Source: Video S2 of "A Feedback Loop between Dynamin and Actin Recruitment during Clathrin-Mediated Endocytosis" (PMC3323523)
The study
The authors image live NIH-3T3 mouse fibroblasts by total internal reflection fluorescence microscopy, which shows only the adherent cell surface. They perfuse a cell with alternating pH 7.4 and pH 5.5 buffer to detect single vesicles pinching off, and ask how dynamin, actin and N-BAR proteins depend on each other at these events.

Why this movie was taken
To follow one cell before, during and after latrunculin-B, a drug that interferes with actin assembly. Left panel (TfR5): transferrin receptor tagged with pH-sensitive pHluorin, imaged at the low pH; receptor exposed to the outside is quenched, so spots report internalised, acid-protected receptor. Right panel (Lifeact): lifeact-mCherry, which labels F-actin. Both are greyscale. The printed clock runs from 00 to 54 min. In the typical protocol, vehicle (DMSO) runs for about 13 min, 2.5 µM latrunculin-B until about 39 min, then washout with vehicle; exact switch times here are not stated. A perfusion glitch occurs at 35 min. No scale is given.

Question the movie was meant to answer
Do actin structures and internalisation spots change with drug exposure and washout, and if so how and when?

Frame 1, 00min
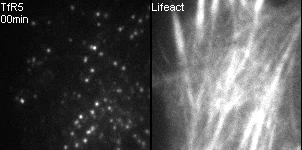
This fibroblast is taking up transferrin receptor from its adherent surface while a contractile actin network holds it spread on the glass. Receptors normally gather in clathrin-coated pits. N-BAR proteins help to shape and recruit dynamin to the pit neck, dynamin constricts and cuts it, and a brief local burst of actin assembly often accompanies the cut. Acid buffer quenches pHluorin on the surface and in pits still open to the outside, so the many discrete TfR5 spots mark receptor already sealed inside vesicles or endosomes near the membrane. A single frame cannot say which have just formed.

At the start, presumably in vehicle, the actin is well assembled: Lifeact labels thick, roughly parallel stress fibres, some meeting in a V, over a finer cortical haze. Internalised receptor is scattered across the footprint, more densely in the actin-rich region than toward the dim flank, where a few spots still lie. Any small actin bursts at pits would be hard to pick out against these bundles.

Latrunculin-B binds actin monomers and keeps them from polymerising, so fast-turnover filaments should be most vulnerable. The experiment asks whether vesicle formation falls along with actin, and whether both recover after washout.

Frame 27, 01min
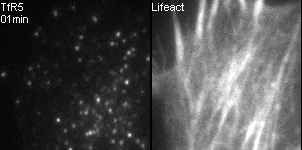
The cell keeps internalising receptor while it remodels its actin, all presumably still in vehicle. Within a minute or two most of the acid-protected TfR5 spots are in new places, yet they remain about as numerous and still denser in the actin-rich region. New vesicles are probably pinching off as older ones move out of the thin illuminated layer or dim as proton pumps acidify their interior, quenching pHluorin from within. Moving endosomes also contribute, so spot turnover is not itself a count of scission events.

The stress fibres hold their overall orientation, but the bundle on the right thins and dims, and the central mesh resolves into narrower strands. These shifts, before the drug is expected, suggest ordinary assembly, disassembly and sliding under myosin tension; some of the dimming could be bleaching or slight lifting from the glass. This moving baseline means that a single fading bundle later would not by itself show a latrunculin effect.

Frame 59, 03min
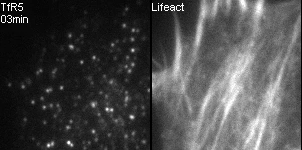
The fibroblast is gathering part of its loose cortical actin into tension-bearing bundles, still presumably in vehicle. Over about two minutes, a fibre entering from the upper margin progressively sharpens and reaches inward until it meets its left-hand neighbour, making a narrow V, while the Lifeact haze between it and the central bundle thins. The neighbour's thick segment also extends further inward, and the central mass separates into cleaner strands. Myosin II pulling neighbouring filaments into alignment, with turnover of the mesh between them, would probably do this; new polymerisation along the fibre is an alternative that Lifeact intensity cannot exclude. Near the dim left flank, the actin-rich edge brightens, perhaps through local assembly or closer contact with the glass.

The cell also shows more internalised receptor as this happens. TfR5 spots keep changing places and rise from roughly 75 to 100 at a time, with gains in the lower centre, toward the left flank and on the right. More frequent scission could explain that, but so could closer membrane contact or endosomes moving into the illuminated layer. Bundle remodelling therefore causes no loss of internalised receptor, and the untreated level is itself still rising.

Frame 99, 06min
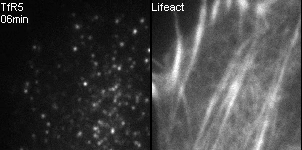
The fibroblast is still pruning and tightening its contractile actin, presumably in vehicle. The broad central Lifeact mass condenses over about two minutes into a compact dense segment with separate strands, and the surrounding mesh thins. Myosin probably draws filaments together there while unbundled ones disassemble. Toward the upper margin, the fibre that fed this bundle fades along its length, leaving a bright stub at the edge, possibly its adhesion-anchored end. The lower right pair loses one partner and the strand running inward past the V's junction thins and splits in two, whereas the thick segment of the V's left arm brightens and a new actin-rich patch builds up at the left flank. Such opposite changes in neighbouring structures fit local turnover better than general bleaching or loss of focus.

Internalised receptor remains abundant, but from about 4 min TfR5 spots concentrate between the central and right bundles, so the earlier leftward gain did not last. More local scission or endosomes gathering there could explain this. Actin bundles can thus disassemble here without an evident fall in internalised receptor.

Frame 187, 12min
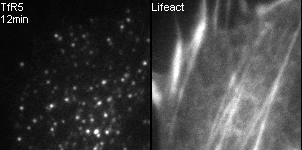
The fibroblast is pulling its actin network inward and probably drawing back part of its edge, still presumably in vehicle. At the upper margin, broad actin stubs give way to thin strands over darkening gaps, beside a concave actin arc that becomes clear by about 10 min. This resembles a contracting edge that leaves retraction fibres behind. The dense part of the central bundle slides away from that margin and, after about 10 min, loosens into several strands, while a curved strand appears between it and the right bundle. The V loses its inward extension by about 8 min as its two arms thicken near the margin. Myosin-driven flow against adhesions, plus local disassembly, would explain this combination.

Receptor uptake appears to persist: TfR5 spots remain plentiful, and by 12 min they spread again toward the left flank, so the clustering between bundles was temporary. Any later latrunculin effect must therefore exceed this considerable spontaneous fraying and retraction.

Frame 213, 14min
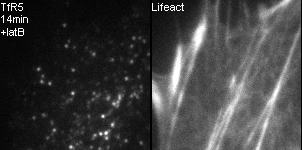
Latrunculin-B reaches the cell at about 13 min by the printed label, confirming that everything before was the untreated baseline. Within the next minute the loose actin is the first to change. The Lifeact mesh and curved strand between the central and right bundles fade, while the stress fibres stay and stand out more sharply. The central bundle, frayed just before the drug, straightens into parallel strands that run on to the upper margin. Fast-turnover cortical filaments probably shrink once the drug sequesters their monomers, whereas bundled, crosslinked filaments last longer. Myosin still pulling on them, with less mesh to resist, could draw them taut. Similar tightening occurred before the drug, so cause is not yet certain.

The cell still holds many TfR5 spots, some now clustered near the right bundle, but they have become dimmer and sparser toward the left flank and upper margin. The total falls to about 80 from the 90-100 usual since 3 min, just below the lowest level of that baseline. This may be an early fall in vesicle formation, though dimming of faint spots below visibility could account for part of it.

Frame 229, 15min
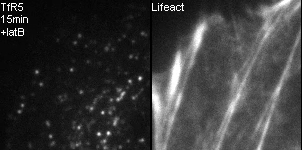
Latrunculin-B has been in for a minute or two, and the cell is losing fine actin at its upper margin while its stress fibres hold. The thin Lifeact strands there fade progressively, and a faint curved rim appears beside the tip of the V's right arm, probably an edge recoiling as its weakest filaments fail. The central bundle's separate strands draw together and its lower part swings toward the right bundle, whose mesh-poor surroundings darken further. This supports selective loss of fast-turnover actin with myosin still pulling on the rest, although retraction had begun before the drug.

Receptor-filled compartments persist in part: several bright TfR5 spots between the central and right bundles stay almost in place throughout, while a cluster by the right bundle rearranges into an elongated chain. These are probably endosomes, perhaps tubulating, rather than fresh vesicles, so they could mask part of a drop in scission. The total nevertheless keeps slipping, to a little over 70. The upper region and left flank are already depleted by about a third or more, while the lower centre holds close to its untreated number. Dimmer spots still come and go, so formation has slowed at most, not stopped.

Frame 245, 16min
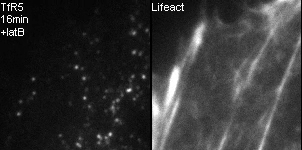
Latrunculin-B is now undermining the stress fibres as well as the fine actin, about three minutes into exposure. The central bundle thins at mid-length, kinks, then comes apart: its upper part frays into a fork while its lower part narrows and draws back from the gap. Myosin tension probably pulls apart a bundle that can no longer replace lost filaments. The V's right arm also fades between its tip and base, and its left arm's thick segment shortens and slides inward, probably as its anchorage slips. The right bundle stays continuous, so the earlier view that stress fibres resist the drug holds only for some. At the upper margin, the rim gives way to scalloped actin arcs around dark gaps, consistent with continuing retraction.

The cell loses internalised receptor in the same minute. TfR5 spots drop from a little over 70 to about 55, and the lower centre, which had held its number, now loses about a third, especially dimmer spots, while bright clusters persist near the right bundle. Fewer new vesicles beside surviving endosomes would fit. Lost contact or endosome movement could contribute, but this region is still covered by cortical actin and does not pull away.

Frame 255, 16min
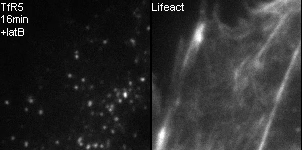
Latrunculin-B now lets contractile actin collapse along weakened lines within about a minute. The thick segment of the V's left arm, which had crept inward for a minute or so, runs away from the upper margin faster and faster, speeding up about fivefold in some 40 s until it is almost out of view. Its thin companion fibre fades, while the right arm's bright tip stays near the margin, joined to what remains below only by a faint strand. A slow creep that turns into a run suggests an anchorage failing progressively under tension, after which myosin contraction or elastic recoil draws the bundle in. The central bundle's lower part disappears early on, and its upper part shortens and ends in a small knot, probably filaments bunching at the free end. The right bundle still holds, perhaps because it is better anchored or crosslinked. Actin arcs at the upper margin keep fraying around the dark gap.

TfR5 spots now stand at a little over 50, not much more than half the untreated level, and a few appearing toward the lower left do not restore it. The remaining spots are on average about as bright as before the drug, so general dimming does not explain the loss. The brightest compartment persists and turns on its axis, as expected of an endosome. Fewer scission events are now a likely explanation, though this view alone cannot prove it.

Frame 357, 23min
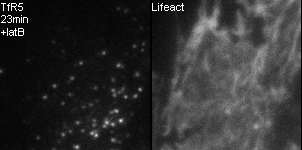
Latrunculin-B has now dismantled nearly all the long stress fibres, about ten minutes into exposure. The left arm's sliding segment has left the view by 17 min. The right bundle, which I had thought might be better anchored, thins and breaks up between 18 and 20 min, so its resistance was only a delay. The right arm's tip survives near the upper margin but dims, broadens and splays, probably as its filaments lose tension and crosslinking. Meanwhile Lifeact haze rises across the interior, with short strands and a few small foci. This could be collapsed filaments regrouping, or Lifeact freed from fibres, including probe bound to monomer. Ragged actin projections around the dark gaps and a thin strand along the left flank suggest a weakened, retracting edge.

Internalised receptor settles at a reduced level. TfR5 spots stay near 50 at a time, roughly half the untreated number, with a low near 40 around 20 min. Newly appearing spots that last at least 20-30 s are about half as frequent as before the drug. The upper region and left flank lose most, so the remainder is increasingly confined to the lower central region. This fits slower vesicle formation without a complete block, although lost contact near the gaps contributes and endosomes make up part of what remains.

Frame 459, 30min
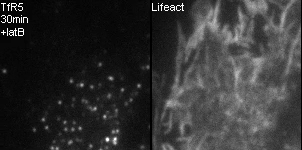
The cell, still in latrunculin-B, is not rebuilding stress fibres; it is drawing its remaining actin into short, branched strands while its edge keeps opening up. The last diagonal strands on the right thin and fragment. In the interior, a short strand sharpens from about 26 min and becomes the stem of a Y by 28 min. The Lifeact haze turns patchy and mesh-like, so at least some of it is probably filamentous actin, not only freed probe. Residual myosin could pull drug-resistant filaments into such nodes. Around 29 min a new dark gap opens below the upper margin, and gaps at the lower left become clearer between thin projections, probably where weakened cortex tears, retracts or lifts from the glass.

Internalised receptor stays low overall, at about 50-60 spots, but becomes unevenly distributed. The upper region is almost empty of spots by 30 min, where the cortex is most broken up, while the lower centre regains some of what it lost. A few bright ones seem to persist for minutes, as endosomes would, while dimmer spots keep changing. Vesicle formation is therefore probably reduced rather than abolished, and may be best preserved where cortex still lies flat on the glass.

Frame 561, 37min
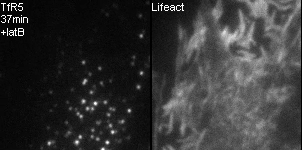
After about 24 minutes in latrunculin-B, the cell is losing even its short actin strands. The Y I attributed to drug-resistant filaments breaks up and blurs into mesh by about 35 min, so it was only transient, and the long strands on the right shorten and fragment, leaving a curved piece near the upper margin. Along that margin, Lifeact instead gathers into bright clumps and curled arcs around the gaps, while the left-flank strands shorten into broad, separate patches. Slow filament loss plus residual myosin bunching the remnants would explain this.

The perfusion glitch builds from about 34 min, peaks just after 35 min and probably lets pH rise, so surface receptor and open pits light up as haze, and spots there cannot be counted as internalised; a weaker rise at 32 min may be similar. The haze is strongest in the lower central region, where internalised spots also cluster, so their confinement may partly reflect where receptor-bearing membrane stays near the glass. Once quenching returns, about 55-60 spots remain and keep changing places: still well below the untreated number, though the lower centre is back near its own starting level. Internalised receptor thus persists without stress fibres, but at a reduced level across the footprint.

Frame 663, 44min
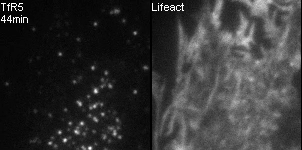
The fibroblast is organising actin into longer filaments again while latrunculin-B is still labelled as present; the label goes only at about 44 min, at the very end of this interval. Lifeact's broad left-flank patches loosen into strands by 40-41 min, as the gaps at the lower left fill in, and a faint interior strand lengthens through 42 min. By about 43 min curved fibres loop along the lower left, a transverse fibre joins them to the interior, and the interior strand becomes a long, thin fibre. Because this precedes the labelled washout, released monomers cannot be the main cause unless fresh buffer reached the cell early. Regrouping of surviving filaments by myosin and crosslinkers, or weakening drug action, fits better. The clumped rim and dark gaps at the upper margin persist, so the change is local and no thick stress fibres have returned.

Internalised receptor also recovers a little before washout. TfR5 spots rise to roughly 65-70, with gains toward the upper region and left flank, but stay about a quarter to a third below the untreated number. Cortex settling back on the glass, renewed vesicle formation or returning endosomes could each contribute.

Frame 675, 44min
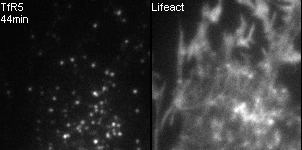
With latrunculin-B just withdrawn, the fibroblast's recovering actin gathers into a dense contractile-looking mass rather than stress fibres. In under a minute, separate Lifeact patches brighten in the lower right interior, a faint transverse band appears below them, and patches and band merge into one bright, irregular mass. Freed monomers probably fuel a burst of cortical assembly that myosin pulls together; collapse of existing mesh could contribute. As the mass forms, the dark gap at the right edge opens inward and those at the upper margin widen, suggesting that renewed tension retracts or lifts poorly anchored edges. The long interior fibre I took as a sign of recovery fades, and the lower-left loops partly disappear, so that organisation was transient.

Internalised receptor does not surge with this actin. TfR5 spots remain plentiful, thin out at the lower left and appear farther up the left side, with no matching cluster at the new mass, so scission shows no evident immediate rebound.

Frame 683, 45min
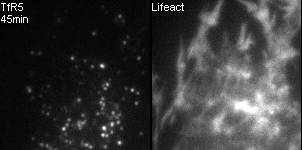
Shortly after washout, the fibroblast keeps concentrating actin into the dense interior mass rather than rebuilding stress fibres. Over about half a minute the mass brightens steadily in place, and its uneven lobes fuse into a compact, elongated core while the small focus at its right end dims. Signal rising at the core without visible inward streaming favours local assembly from freed monomers, with myosin probably compacting it. A second patch below it also brightens, so the recovery is not confined to one site.

The upper margin, by contrast, keeps opening. The actin beside the V-shaped remnant fades, leaving the remnant nearly isolated in the gap, while the flanking clump draws out into a tapered strand, probably under tension against a remaining attachment. The faint transverse fibre from the left flank also disappears.

TfR5 spots hold near 70, mostly beside or below the mass rather than gathered at it. Several appear along the lower left, so the earlier thinning there was fluctuation. There is still no clear rebound toward the untreated number.

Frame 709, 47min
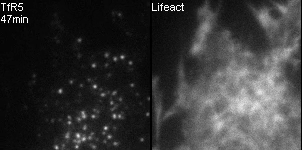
The recovering fibroblast now exchanges its dense actin mass for an evenly spread cortical mesh. Over about a minute and a half the bright core dims from its edges, breaks into patches and blends into Lifeact signal that rises around it. Filaments in the core probably disassemble and their monomers feed assembly across the cortex, though spreading of the mass itself could contribute. The mass was thus a transient burst, and my earlier emphasis on myosin compaction was too strong.

The mesh also advances toward the upper margin as a rounded lobe, partly refilling the gap, while the isolated V-shaped remnant shrinks and disappears. This suggests renewed protrusion or re-adhesion after washout, but the dark gap at the lower left deepens and no stress fibres have returned.

Internalised receptor stays plentiful. A row of TfR5 spots that persisted near the upper interior, probably endosomes, vanishes after about 46 min, and new spots appear nearby and farther right. A few lie where the mesh has spread, but there is still no clear overall rebound.

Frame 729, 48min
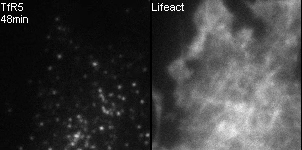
About five minutes after washout the fibroblast is re-extending its edge, in line with the renewed protrusion I suggested earlier. The Lifeact mesh fills steadily into the upper gap, merging with the clump beside it. Around 48 min a knob pushes farther into the gap, and an actin-rich lobe then bulges from the left flank where there had been only a thin strand. Restored monomer supply probably feeds branched assembly at these fronts; blebs usually begin poor in actin, so they fit less well, but settling of lifted edge onto the glass could contribute. The strand across the lower-left gap dissolves as the gap greys, so its deepening has stopped. Inside, the mesh evens out, and faint diagonal strands on the right hint at bundling, not yet stress fibres.

Internalised receptor spreads with the cell: the bright upper-interior endosome row disperses, while small TfR5 spots appear toward the upper left, along the re-extending flank. Uptake may be resuming there, but endosomes entering newly apposed cytoplasm would look similar, and overall numbers show no clear rise.

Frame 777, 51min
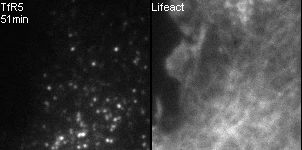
The fibroblast, about eight minutes after washout, has largely restored continuous cortical actin and is beginning to align it. The knob in the upper gap rounds up and brightens, then joins the far side. By about 50 min mesh fills the gap, leaving a bright actin patch near the margin. Restored assembly probably closes it, with re-adhesion contributing. The dense interior signal fades into fine diagonal strands, as myosin and crosslinkers might produce from regrown filaments, but thick stress fibres remain absent.

The left flank stays unsettled. Its strand narrows and straightens, probably under tension, beside a new notch, while the neighbouring lobe bulges outward. The lower-left gap darkens again, so its earlier greying was not lasting recovery.

Internalised receptor remains plentiful, with more TfR5 spots in the refilled upper region by 51 min. One upper-interior spot stays almost fixed throughout, suggesting a tethered endosome or repeated scission at one site. Overall numbers still show no clear rebound.

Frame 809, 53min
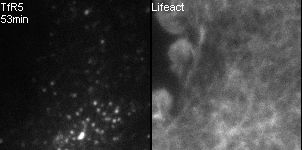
The recovering fibroblast, about ten minutes after washout, is still pushing out rounded lobes along its left flank. At the lower left, the strand I thought was under tension brightens at its base, thickens into a crescent by about 53 min, then swells within tens of seconds into a round lobe that partly fills the gap. A second lobe bulges above, while the earlier one narrows and gains a brighter rim. Such fast, rounded swelling fits pressure-driven blebbing followed by cortical actin assembly about as well as protrusion, so I dismissed blebs too readily. Inside, the bright patch at the upper margin fades and the dense mesh evens out, with no thick stress fibres.

Internalised receptor thins in the upper region, so its gain there did not last. The fixed spot disappears near 53 min. In the lower centre, one TfR5 compartment brightens steadily and finally shows a short tail, probably an endosome gaining receptor by fusion and tubulating, rather than evidence of faster scission.

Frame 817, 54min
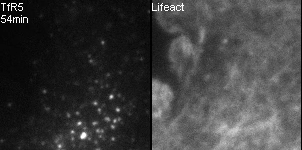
The fibroblast ends the movie, about eleven minutes after washout, with a continuous cortex that is starting to bundle but no rebuilt thick stress fibres. The lower-left lobe swells further up the gap and then slows, while the bright actin at its base dims. The lobe above it becomes patchy and the topmost one clears to a rim. This fits bleb-like expansion followed by cortical remodelling, though uneven contact with the glass could contribute. In the lower interior, Lifeact patches sharpen into an oblique band, probably mesh being aligned by myosin and crosslinkers. Two small actin foci also appear, without an obvious matching receptor spot.

Internalised receptor stays concentrated low in the cell. The brightest TfR5 compartment loses its tail and rounds up, so any tubulation was brief. A bright spot that appears above the cluster could be a new vesicle or an arriving endosome. The cell ends with about 55-60 spots, roughly 60% of its untreated number, and the upper region is still sparse. Latrunculin-B therefore reshaped actin profoundly and partly reversibly, and internalised receptor fell along with the actin but had not regained its starting level; scission rate itself is not measured here.

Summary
This fibroblast internalises transferrin receptor through vesicles that pinch off its adherent surface, while myosin-loaded actin bundles and a fast-turnover cortex hold it spread. From 0 to 13 min, untreated, the cell already pruned fibres and retracted its upper edge, and internalised receptor rose to about 95 spots at a time by 3 min and held there. Latrunculin-B, labelled from about 13 min, first thinned the fine mesh, probably by sequestering monomers. The central bundle came apart by 16 min, the V's left arm crept and then ran out of view by 17 min, and the right bundle broke up at 18-20 min. Receptor spots fell by nearly half over the same few minutes, to about 50. By 30 min only mesh and short strands remained around widening gaps, and by 37 min even the strands had mostly blurred into mesh and clumps. Strands regrouped and spots rose to 65-70 at 40-44 min, before the drug label disappeared at about 44 min. A dense actin mass formed at 44-45 min, then dispersed into cortical mesh by 47 min. The mesh closed the upper gap by about 50 min, and rounded lobes grew on the left flank. Thick stress fibres had not returned by 54 min.

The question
Yes, both changed. Actin: stress fibres at 00 and 14 min had become sparse mesh by 30 min, and after washout (45, 54 min) a continuous cortex returned without thick fibres, so recovery was partial and of a different architecture. Internalisation spots: about 95 before the drug, 55 by 16 min, 40-60 from 17 to 31 min, 65-70 at 40-44 min, and mostly 55-75 after washout, with a brief peak near 52 min. Newly appearing spots that lasted at least 20-30 s also fell by about half. Surviving spots were not lastingly dimmer or broader, so focus or general dimming does not explain the fall. The lower centre, halved by 17 min, regained its starting number while still in the drug; the upper region and left flank, where cortex broke up, stayed depleted. The timing fits reduced vesicle formation when actin assembly is blocked, though not a complete block. Elsewhere, actin has been found to matter most for this uptake when membrane tension is high (PMC3924242), which could explain a partial effect. Scission itself is identified from new spots at low pH matched to coated structures (PMC3062526), which this movie does not show. Endosome movement, lost contact, bleaching, the perfusion glitch, which builds from 34 min and peaks at 35 min, and the use of one cell further limit inference, and washout gave no full or lasting rebound.

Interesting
1. Fibres failed in sequence, the central bundle minutes before the right one. Local turnover, crosslinking or tension might set latrunculin resistance. The order is clear, the cause a guess. Test: image α-actinin, myosin and adhesions, measure actin turnover by photobleaching, and add blebbistatin.

2. A dense actin mass began to form within about half a minute of the drug label disappearing and dispersed within about three minutes. It could be an assembly overshoot from released monomers, or contraction of existing mesh. I am confident of the transient, unsure of its mechanism. Test: repeat washout with Arp2/3, formin or myosin inhibitors, and with single-molecule actin speckles to separate assembly from flow.

3. Rounded lobes swelled from the left flank at 48-54 min, at times within tens of seconds. Blebbing through a weak, recovering cortex or branched-actin protrusion could explain them; confidence is moderate for expansion, low for type. Test: image a membrane marker with Lifeact, away from TIRF alone, and vary osmotic pressure or inhibit Arp2/3.

